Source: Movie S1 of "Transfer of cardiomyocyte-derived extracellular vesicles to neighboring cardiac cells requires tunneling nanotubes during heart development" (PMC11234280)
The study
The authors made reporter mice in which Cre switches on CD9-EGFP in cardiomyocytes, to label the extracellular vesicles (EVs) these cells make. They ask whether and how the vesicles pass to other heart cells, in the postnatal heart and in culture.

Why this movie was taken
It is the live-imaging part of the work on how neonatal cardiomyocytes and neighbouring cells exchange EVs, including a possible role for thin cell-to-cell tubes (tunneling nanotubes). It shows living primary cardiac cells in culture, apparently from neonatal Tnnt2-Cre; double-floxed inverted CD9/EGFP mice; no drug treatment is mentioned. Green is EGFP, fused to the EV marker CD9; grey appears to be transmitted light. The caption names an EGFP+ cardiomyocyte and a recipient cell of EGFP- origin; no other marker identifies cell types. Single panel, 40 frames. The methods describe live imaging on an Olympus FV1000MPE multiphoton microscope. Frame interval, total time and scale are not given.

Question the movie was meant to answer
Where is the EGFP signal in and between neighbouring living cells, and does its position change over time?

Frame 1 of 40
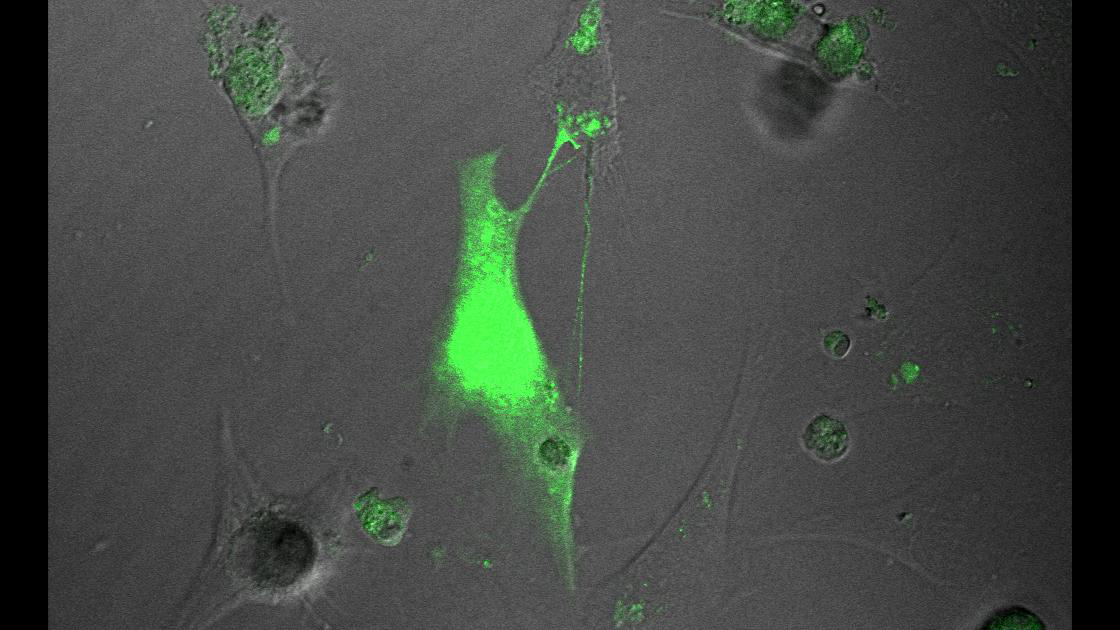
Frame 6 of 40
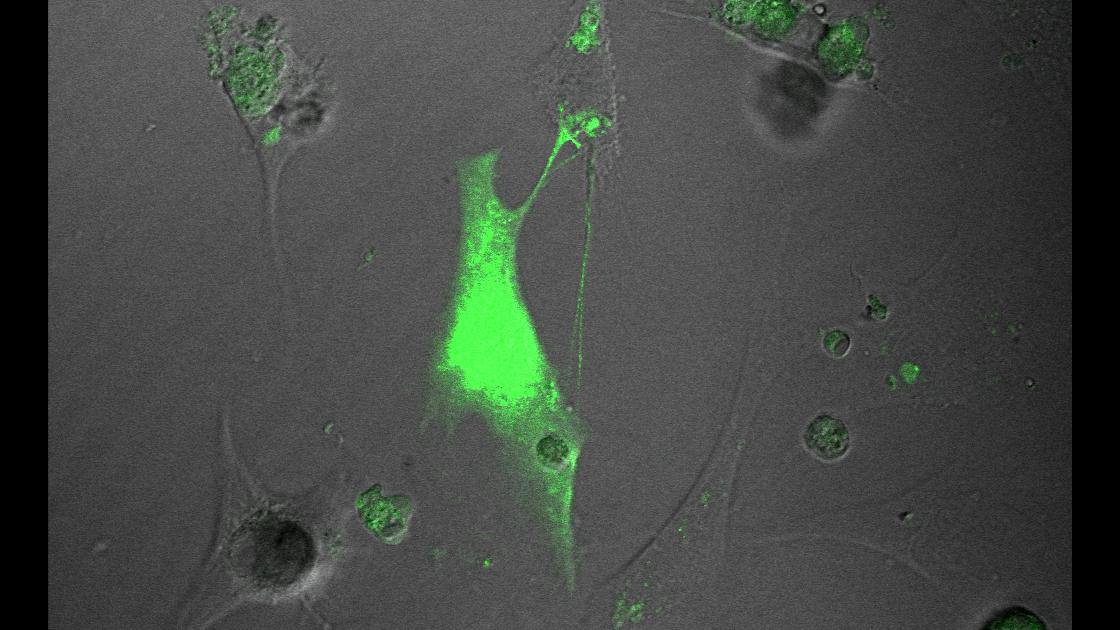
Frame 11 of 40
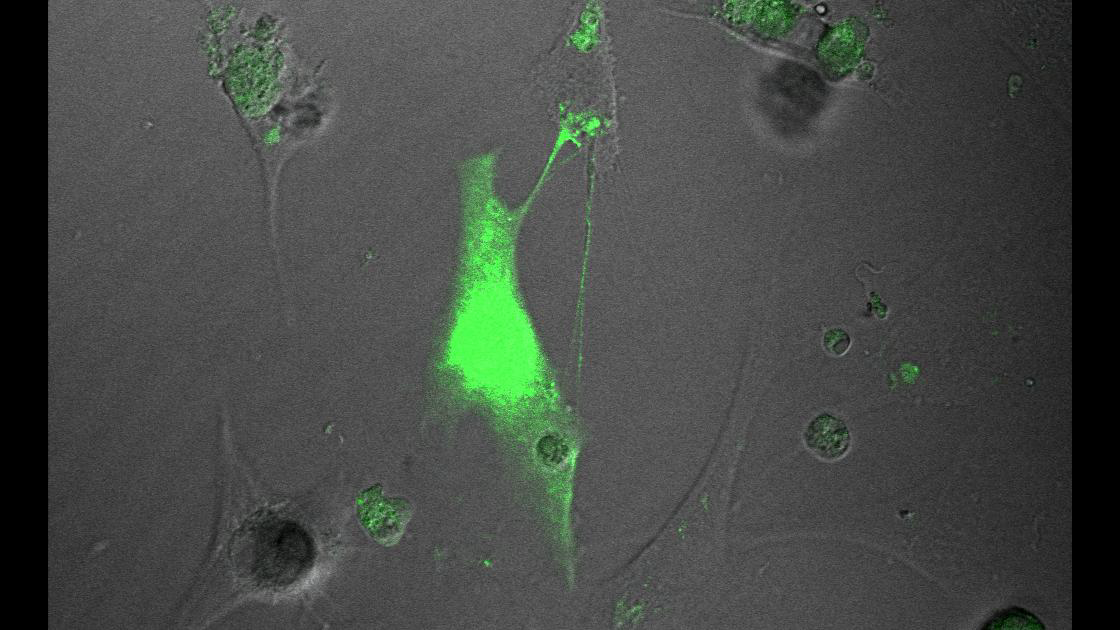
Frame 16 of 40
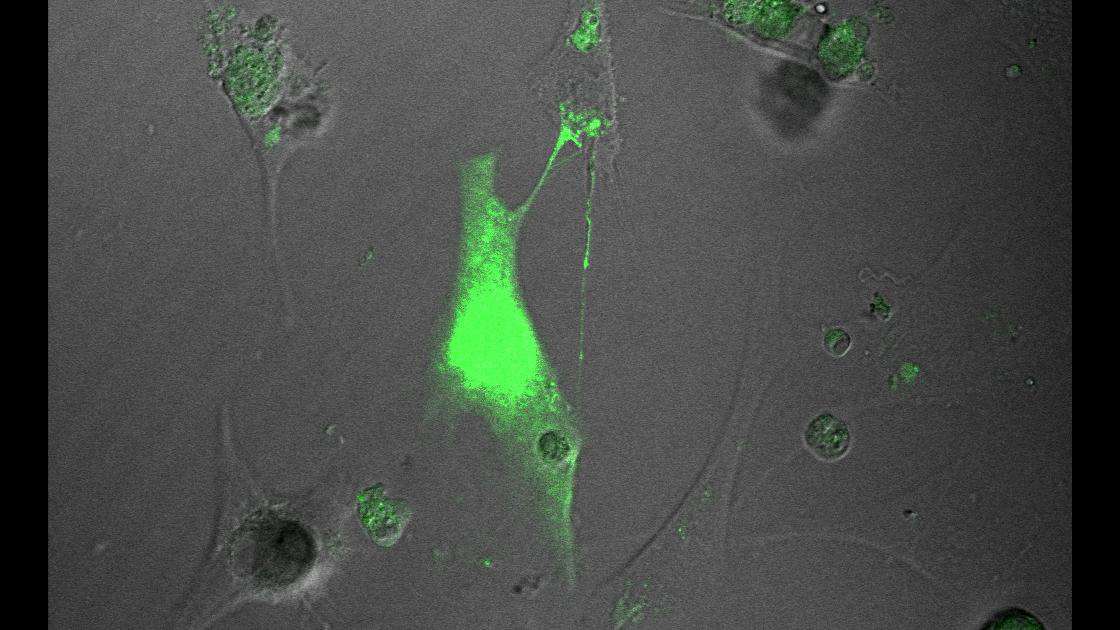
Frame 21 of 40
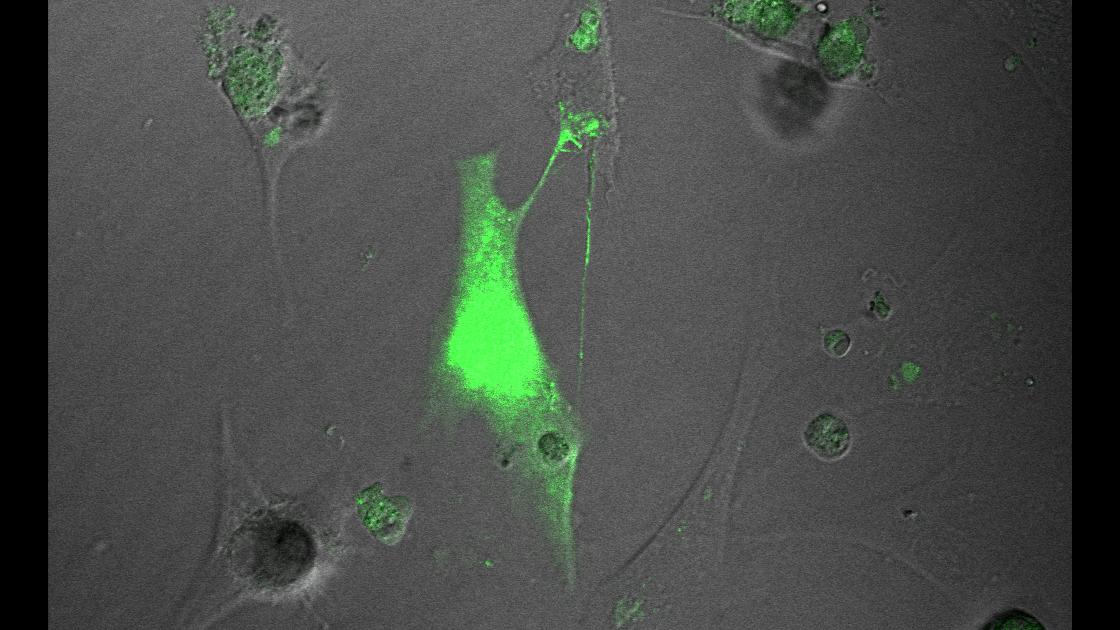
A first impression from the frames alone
One strand of the labelled thread is lost and its membrane ends up on the neighbour's side. Seen: in one frame step the strand nearer the cardiomyocyte disappears and a bright swelling appears near the old fork, while the parallel strand remains. Inference: the strand broke or let go near the cardiomyocyte and recoiled toward the neighbour. This would put CD9-bearing membrane on the recipient's side without a secreted vesicle or cargo moving through a tube. The background's EV and nanotube framing does not cover it. Because the label's source is probably the cardiomyocyte, the uneven break decides who keeps the membrane.

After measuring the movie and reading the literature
Snapped cell thread recoils toward the neighbouring cell
In one movie, one of two fine green membrane threads running to a heart muscle cell vanishes between two frames and a green bulb appears on the neighbour's side, so this moving signal, in a movie cited for vesicle transport, looks like the recoil of a broken thread; whether the neighbour takes the membrane in was not seen.

What cannot be tested here comes first. The movie has one colour, one plane, no scale or time base, and no replicate. It cannot say who owns the thread, why it failed, or whether the neighbour takes anything in. The count is one event on one strand in one cell pair.

A fine CD9-EGFP thread hangs between a bright cardiomyocyte and a dimmer neighbour. Through frame 11 it forks: one strand continues down on the right, the other slants to the cardiomyocyte's flank. In frame 12 the slanting strand is gone and a ring-shaped bulb sits on the thread, about 30 pixels past the old fork on the neighbour's side.

The event is real. The lost strand falls from 5.2 to -0.1 and never returns; the bulb's gain and the lower thread's loss are each the largest of 39 steps. It is the largest local green jump anywhere in the movie, and no comparable spot lay on the thread before. Drift is zero. The bulb then flattens and its end creeps 27 pixels toward the neighbour, slowing.

The simplest account is a taut strand that let go near the cardiomyocyte and recoiled along its partner. A one-frame brightening on the cardiomyocyte flank may be the other stump, but is weak. Merging should have brightened the thread below the fork; focus loss would not make a bulb; moving cargo would not need a strand to vanish in the same frame.

Some measurements do not help. Summed green is not strictly conserved: it rises slightly at the event and later. The partner's sideways shift starts a frame too early to prove tension. The neighbour's main cluster shows no arrival, and a brightening of nearby spurs comes five frames later beside another bridge. The first reader's claim that the recipient keeps cardiomyocyte membrane is thus only partly supported: label stays on the neighbour's side of the break, outside it, through frame 40.

The paper cites this movie for active EV transfer and likens the moving signals to gondolas. Breakage does not appear in the passages found; Figures 3 and 4 and Figure S3 show no live threads. This moving signal is better read as recoil. That weakens one piece of evidence, not the contact-dependence experiments.

Nanotube breakage, CD9's link to nanotube duration, retraction of tensed branches and bulging at junctions are known. What remains is one filmed example showing that reporter signal moving along a thread can be the thread itself.

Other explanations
1. Cargo or EV ('gondola') moving inside the thread, the authors' reading: about 8%. For: a bright body moves toward the recipient; the paper invokes gondolas; green is not strictly conserved. Against: 1 of 1 such body appears in the very frame in which a strand vanishes, none is seen before, and it becomes a long bright segment. On the thick bridge a corrected kymograph shows no clear travelling particle, but sampling may be too slow to see one.
2. Sideways merging (zipping): about 3%. Against: no brightening below the fork (right-strand step -2.0, rank 8), bulb about 30 px beyond it.
3. Loss of focus: about 1%. Against: partner in focus, strand absent for all 29 later frames, bulb appears.
4. Drift, splice, compression: under 1% for the event; compression does affect amounts.
5. The thread is a retraction fibre or the neighbour's own protrusion, the bulb an early migrasome-like swelling: about 35%, compatible with recoil. For: branching; dark process apparently rooted in the neighbour; bulges favour three-way junctions. Against a lasting migrasome: it becomes a rod by about frames 17-20.
6. Break provoked by laser light or imaging buffer: untestable here.

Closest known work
Nearest: PMC11383530 (opened, passages). Same: nanotubes in a CD9 study break or dissociate in live imaging, mean duration about 11 min, longer with CD9 antibody. Differs: actin reporter, neuronal line; passages read do not follow the membrane after the break.
PMC9551289 (opened, passages): HEK293 TNTs break when cells separate faster than about 0.5 um/min. No label redistribution.
PMC9806176 (opened, passages): TNTs behave as tensed tubes; a tweezer-pulled Y branch retracts when force subsides. Imposed force.
PMC11900186 (opened, passages): bulges on retraction fibres form mainly at three-way junctions under raised tension. No strand break.
PMC4476149 (opened, passages): some TNTs cannot be told from retraction fibres.
PMC11257967 (opened, passages): review; pulling force can aid protrusion tip scission.
PMC5485076 (opened): abstract gives membrane transfer along TNTs; no breakage passage found.
PMC5833423 (not opened, abstract): cardiomyocyte-myofibroblast nanotubes carry mitochondria.
Left as new: one filmed example, with a cardiac CD9-EGFP reporter, in which the moving signal coincides with loss of a strand and stays on the neighbour's side.

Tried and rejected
Drift, splice, focus loss: rejected. Sideways merging: rejected. Strict conservation of label: not upheld, the sum rises by 1772-2254 at the event and further later. Sideways jump of the partner as a tension test: inconclusive. Arrival in the neighbour: main cluster shows none. The left spurs do jump, 2569 to 5214, but between frames 16 and 17, five frames later and beside the thick bridge, so not assigned to this event, though a link is not excluded. First bridge kymograph was misplaced; the corrected one shows no clear travelling particle. Speeds in real units: impossible. Two targeted searches for breakage leaving donor membrane on a recipient gave no direct match.

